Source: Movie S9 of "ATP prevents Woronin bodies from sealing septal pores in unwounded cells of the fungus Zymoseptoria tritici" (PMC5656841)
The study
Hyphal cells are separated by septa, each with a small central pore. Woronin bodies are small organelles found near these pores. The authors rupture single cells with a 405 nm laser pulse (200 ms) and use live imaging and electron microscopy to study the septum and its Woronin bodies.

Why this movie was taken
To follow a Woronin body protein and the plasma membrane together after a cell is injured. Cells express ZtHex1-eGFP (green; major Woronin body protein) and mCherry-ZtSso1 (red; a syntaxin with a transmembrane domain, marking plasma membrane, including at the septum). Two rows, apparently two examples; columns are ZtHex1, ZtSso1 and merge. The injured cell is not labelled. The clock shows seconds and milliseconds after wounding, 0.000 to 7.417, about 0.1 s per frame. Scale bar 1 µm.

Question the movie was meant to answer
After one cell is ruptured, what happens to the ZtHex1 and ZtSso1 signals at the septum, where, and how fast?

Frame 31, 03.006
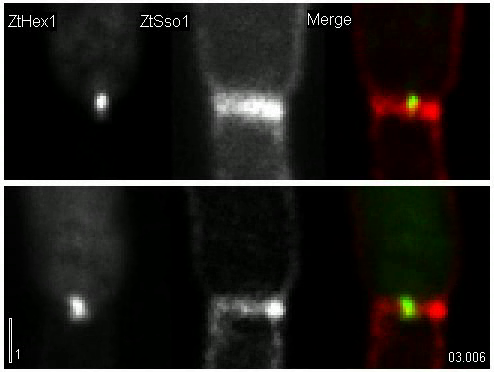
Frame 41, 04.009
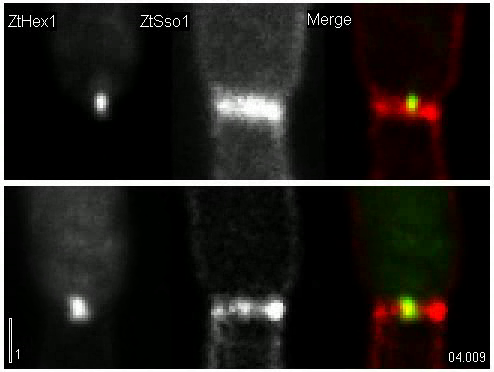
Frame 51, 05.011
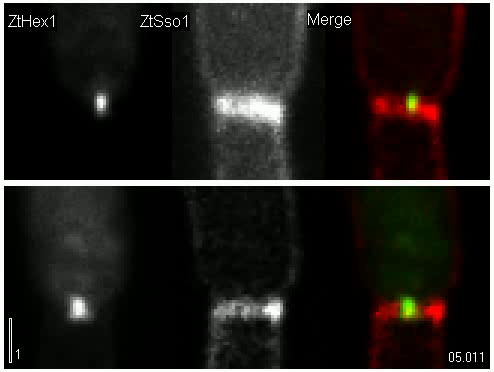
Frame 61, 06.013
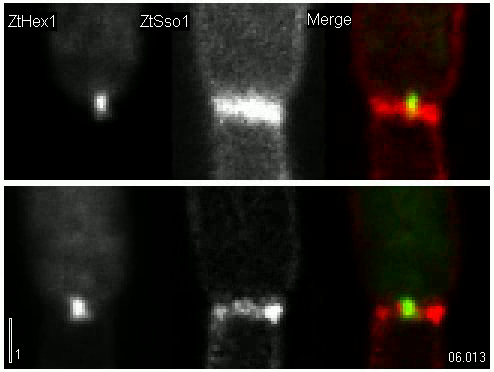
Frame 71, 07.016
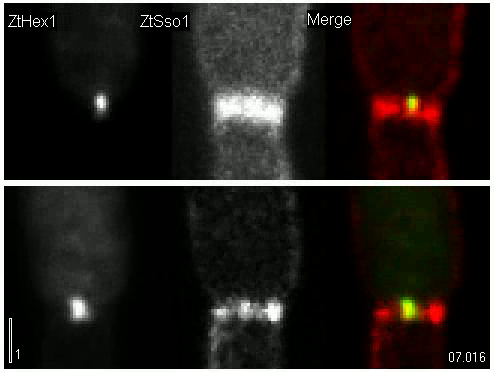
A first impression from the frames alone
ZtSso1 collects at the plug and arches toward the intact cell, against the expected pressure. Frames: from about 2.5 s ZtSso1 is locally brighter at the ZtHex1 spot than on the septum either side, by about 25% at first and 30 to 40% after 5 s. By about 6 s it often forms a slight arch displaced toward the intact cell. In frame 64 the ZtHex1 channel is blank but the ZtSso1 feature remains, so bleed-through is unlikely to be its source. Inference: a septum bulging under one-sided pressure should bow toward the burst cell, so an arch the other way suggests membrane draped or gathered over the intact-cell face of the Woronin body. A slow membrane step would then follow the fast mechanical plug. Alternatives are folding of septal membrane after shrinkage, or tilt. It is clear in only one of two septa.

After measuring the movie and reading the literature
Septum edges sag past a plugged pore
After one fungal cell is burst, a membrane marker is modestly brighter at the plug in one of two septa in this movie, and both septa become slightly arched over seconds because their edges move toward the dead cell faster than their centre, not because membrane moves up over the plug.

What could not be tested comes first: there are no z-stacks, raw data, lipid dye or Hex1 deletion strain, so tilt and cause remain open. The test that could be run, absolute movement of septal flanks and centre, gave support in 4 of 6 septa and went against it in one.

When a hyphal cell bursts, its neighbour stays under pressure and the shared septum is pushed toward the dead cell while a Woronin body lodges in the pore. The first reader saw the membrane marker ZtSso1 gather at that plug and arch the other way, and proposed membrane draped over its intact-cell face.

The gathering is real but small and counted once. In the lower septum ZtSso1 exceeds its flanks at the ZtHex1 spot in all 51 frames from 25 to 75, by about 22-25%, or 6-31% in late bins with other flanks. It appears by frame 13, hardly grows, and the saturated corner is brighter. The upper septum shows 0-14%, and none of four septa in Movies S3 and S6 shows any. Green bleed-through is unlikely, because ZtHex1 was near saturation in frames 10-12 while the red excess was negative.

The arch is a slow trend in both septa here, reaching 60-68 nm, below optical resolution. Its direction was misread. In the lower septum left flank, centre and right flank move 187, 84 and 151 nm toward the burst cell; in the upper, 130, 84 and 150 nm, with drift of at most 5 nm. The plug moves that way too. The centre lags; it does not rise. This removes the conflict with pressure.

The pattern is not universal. Flanks also lead in S3 examples 2 and 3, though those bands are partly saturated; S3 example 1 barely moves, and in S6 the centre overtakes the flanks and the arch shrinks. Arch without gathering in S3 and S6 shows the two are separable. I favour uneven sagging of the rim for this movie at about 55%. Shrinkage of the wall or pinning at the pore is inferred only.

The source paper, the nearest result, already reports ZtSso1 at a plug in Figure 2i, ballooning into the injured cell and read as membrane sealing; its electron micrographs show membrane on the burst side. The file with that balloon carries the S10 caption. Five searches listed no paper on an intact-side arch. What is left is one septum with mild, non-ballooning enrichment and a sag pattern that needs many septa.

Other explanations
1. Membrane draped over the intact-cell face of the Woronin body (first reader). For: excess coincides with ZtHex1 in 51 of 51 frames 25-75, in 1 septum; the intact-side edge does rise relative to its flanks in both main septa, 55-84 nm. Against: centre moves toward the burst cell in 2 of 2; no excess in 4 of 4 S3/S6 septa and only 0-14% in the upper one; EM shows membrane extending to the burst side. About 0.07.
2. Known resealing at the pore, without a visible balloon. For: s010 plug reaches about 2.9 times flanks after background in frames 50-75. Against: here about 0.25 excess and no bulge. The s010 ratio owes much to falling flank signal (plug reading only 188 to 223). Explains the excess, not the arch. About 0.15 as the full account.
3. Tilt, focus change or uneven bleaching. For: left-right asymmetry, single plane, S6 disagreement. Against: intact cell stable, same trend in both main septa. Cannot be excluded; about 0.20.
4. Bleed-through or display scaling. For: saturation, unknown contrast steps. Against: checks. About 0.03.

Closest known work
Nearest: PMC5656841 (source, opened): Sso1 gathering at the plug, membrane sealing and septum bending toward the dead cell; differs in being larger and bulging to the injured side. New here: only a small non-ballooning excess in 1 septum and an uneven sag in 4 of 6. PMC5745230 (opened by search terms): review, septum bends toward the injured cell and the intact-side body plugs; no arch in passages seen. PMC10023807 (opened by search terms): says plugging may require plasma-membrane resealing; no such imaging in passages seen. PMC5345055 (opened by search terms): Lah is a transmembrane tether at the pore rim; no wounding arch in passages seen. PMC2690989 (Leashin): search listing only, not opened.

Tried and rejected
Onset at 2.5 s: rejected, excess present from frame 13 with a dip in 21-24. Growth to 30-40% after 5 s: not robust to flank choice. 'Clear in only one septum': true for the excess, not for the arch. My own earlier wording that all other septa share a growing dead-side bow: withdrawn; S3 example 1 falls 77 to 4 nm, S3 example 2 65 to 44 nm, and S6 177 to 22-54 nm on that edge; only S3 example 3 grows, 54 to 103 nm. Pre-wound Hex spot bleed test: inconclusive, upper spot too near the septum, Sso1 119 against 77-93 beside it. Frame 64 as decisive: weakened. Unused: S3 example 2 intact-edge values (-1318 to 468 nm), edge-finding failures; the a check pre-wound profile, which cut off the septum and was replaced by a check.

